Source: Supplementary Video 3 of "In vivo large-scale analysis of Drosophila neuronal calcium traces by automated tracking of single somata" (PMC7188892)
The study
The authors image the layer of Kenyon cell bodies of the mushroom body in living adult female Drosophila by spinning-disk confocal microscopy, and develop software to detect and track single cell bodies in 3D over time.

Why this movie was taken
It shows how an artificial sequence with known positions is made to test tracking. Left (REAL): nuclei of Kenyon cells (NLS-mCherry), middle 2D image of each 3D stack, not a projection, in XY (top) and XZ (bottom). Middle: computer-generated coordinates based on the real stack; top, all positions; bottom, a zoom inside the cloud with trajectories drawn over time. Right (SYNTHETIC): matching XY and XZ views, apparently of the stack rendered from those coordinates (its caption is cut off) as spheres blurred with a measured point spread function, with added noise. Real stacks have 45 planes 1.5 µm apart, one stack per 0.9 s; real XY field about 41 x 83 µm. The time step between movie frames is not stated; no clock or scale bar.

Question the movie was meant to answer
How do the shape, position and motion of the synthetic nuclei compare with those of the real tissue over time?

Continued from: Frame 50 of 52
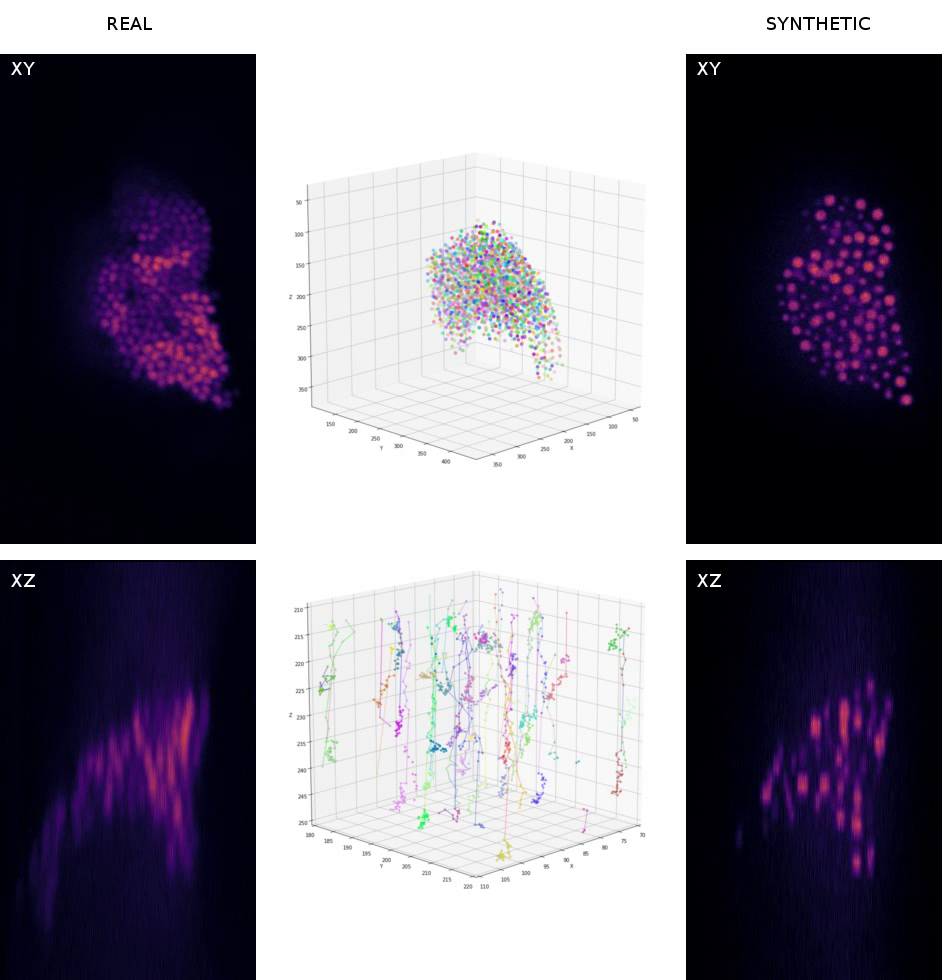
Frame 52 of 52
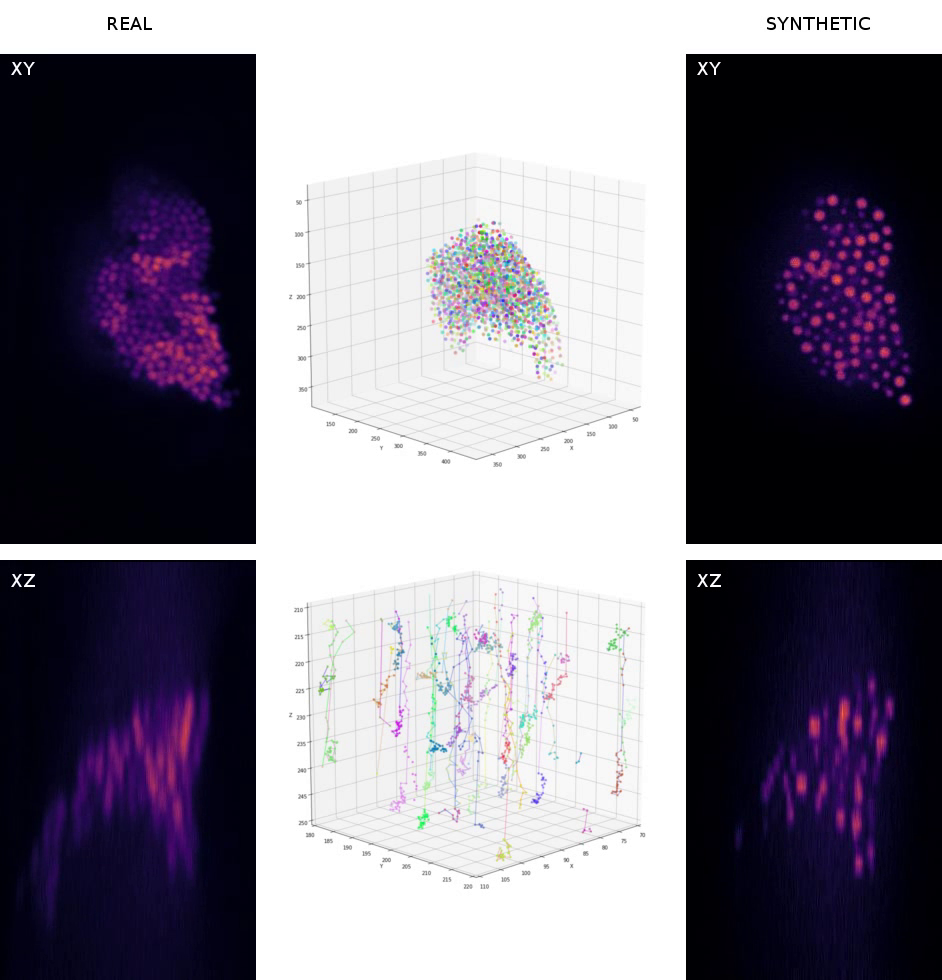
The Kenyon cell layer ends the sequence at rest, about 30 frames after the jolt, with its lasting shift still unrecovered. The real NLS-mCherry nuclei keep the same neighbours, pockets and cap depth. The slight change in flank shading is too small to show cells moving past each other.

The synthetic cloud also holds its depth, and its tracks add only points within their knots. An isolated nucleus on the deep flank brightens and fades again, while one at the upper outer margin does the reverse. Such quick reversals fit separated spheres wobbling through a thin section, or added noise, rather than displacement.

The tail is partly represented: a few synthetic nuclei, including a bright one at its tip, occupy the same XY corner as the real tail. The clearer shortfalls are the sparse packing, the missing pockets and the poorly filled deep flank in XZ. The model therefore tests tracking through shared tissue motion better than separation of tightly packed somata.

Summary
Kenyon cell bodies form a packed cap over the mushroom body calyx. Because each odour normally activates few of them (from other work, PMC6641838), a tracker must keep each soma's identity while the living brain moves. NLS-mCherry reports where the nuclei are, not their activity.

From frames 1 to 21 the real layer sank along the depth axis as one body, unevenly: almost still at first, fastest around frames 8–11, pausing, then resuming. The fixed XY plane therefore cut a different level of the cap, and the tail and flank faded. At frame 22 it jumped about 2 µm deeper in one step; the upper lobe dimmed and two nucleus-poor pockets became distinct. To frame 52 it stayed there without recoil, and neighbours kept their places. If XZ spans all 45 planes, the total shift is about 7 µm, or several nuclear widths. A sideways swing of a few tenths of a micrometre, shared by the whole layer, rode on this descent.

The synthetic nuclei followed the descent, jump and rest, adding local jitter. Settling tissue, sustained contraction and focus slip all remain possible causes.

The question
Largely answered for the planes shown. The synthetic cloud reproduces the cap's shape, slope and shared motion: descent (frames 1–21), the jump (22, the same size within measurement) and lasting rest (22–52). It also shares much of the sideways swing. Some of this match is expected, because its coordinates derive from the real stack.

Individual nuclei match less well. In XY, synthetic nuclei are about a fifth to a quarter less dense, the pockets are missing, and the deep flank in XZ is thinly filled. Axial blur stretches both, but real streaks are about twice as long, probably because packed nuclei merge. During rest (22–52), synthetic nuclei jitter by about 0.2 µm per frame in XY once shared motion is removed, roughly four times the real value of about 0.05 µm. Single-cell jitter along Z cannot be compared, because real streaks overlap there.

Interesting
1. The real layer shifted abruptly and did not recover (frames 22–52). The brain may have settled into a new position, or a muscle may have stayed contracted; focus slip would look alike. Sudden axial movements are also met in other Kenyon cell imaging, where such frames are discarded (PMC6641838). I am confident of the shift but not its cause. Imaging fixed beads or cuticle alongside the nuclei, with and without muscle paralysis, would separate these.

2. The layer swung sideways and back about every six frames before the jolt (peaks near frames 4, 10 and 16), and more weakly afterwards. All regions moved together, so this is not independent cell movement. It may be breathing, pumping or another body rhythm, or stage vibration; with so few cycles, I hold the regularity with low confidence. Recording abdomen and proboscis movements with the same clock would test it.

3. Nucleus-poor spaces change with depth: an early gap closed (frames 8–22) while two other pockets became distinct and then persisted (22–52). They may hold neurite bundles leaving the four neuroblast-derived clones known from other work (PMC7365662), or glia or tracheae. A band of brighter nuclei also stayed in one place although the cells in the plane were partly replaced, so it probably extends in depth; a subtype with stronger driver expression or a clearer light path could explain it. These identities are guesses. Membrane, glial, tracheal and subtype labels in the same brain would test them.

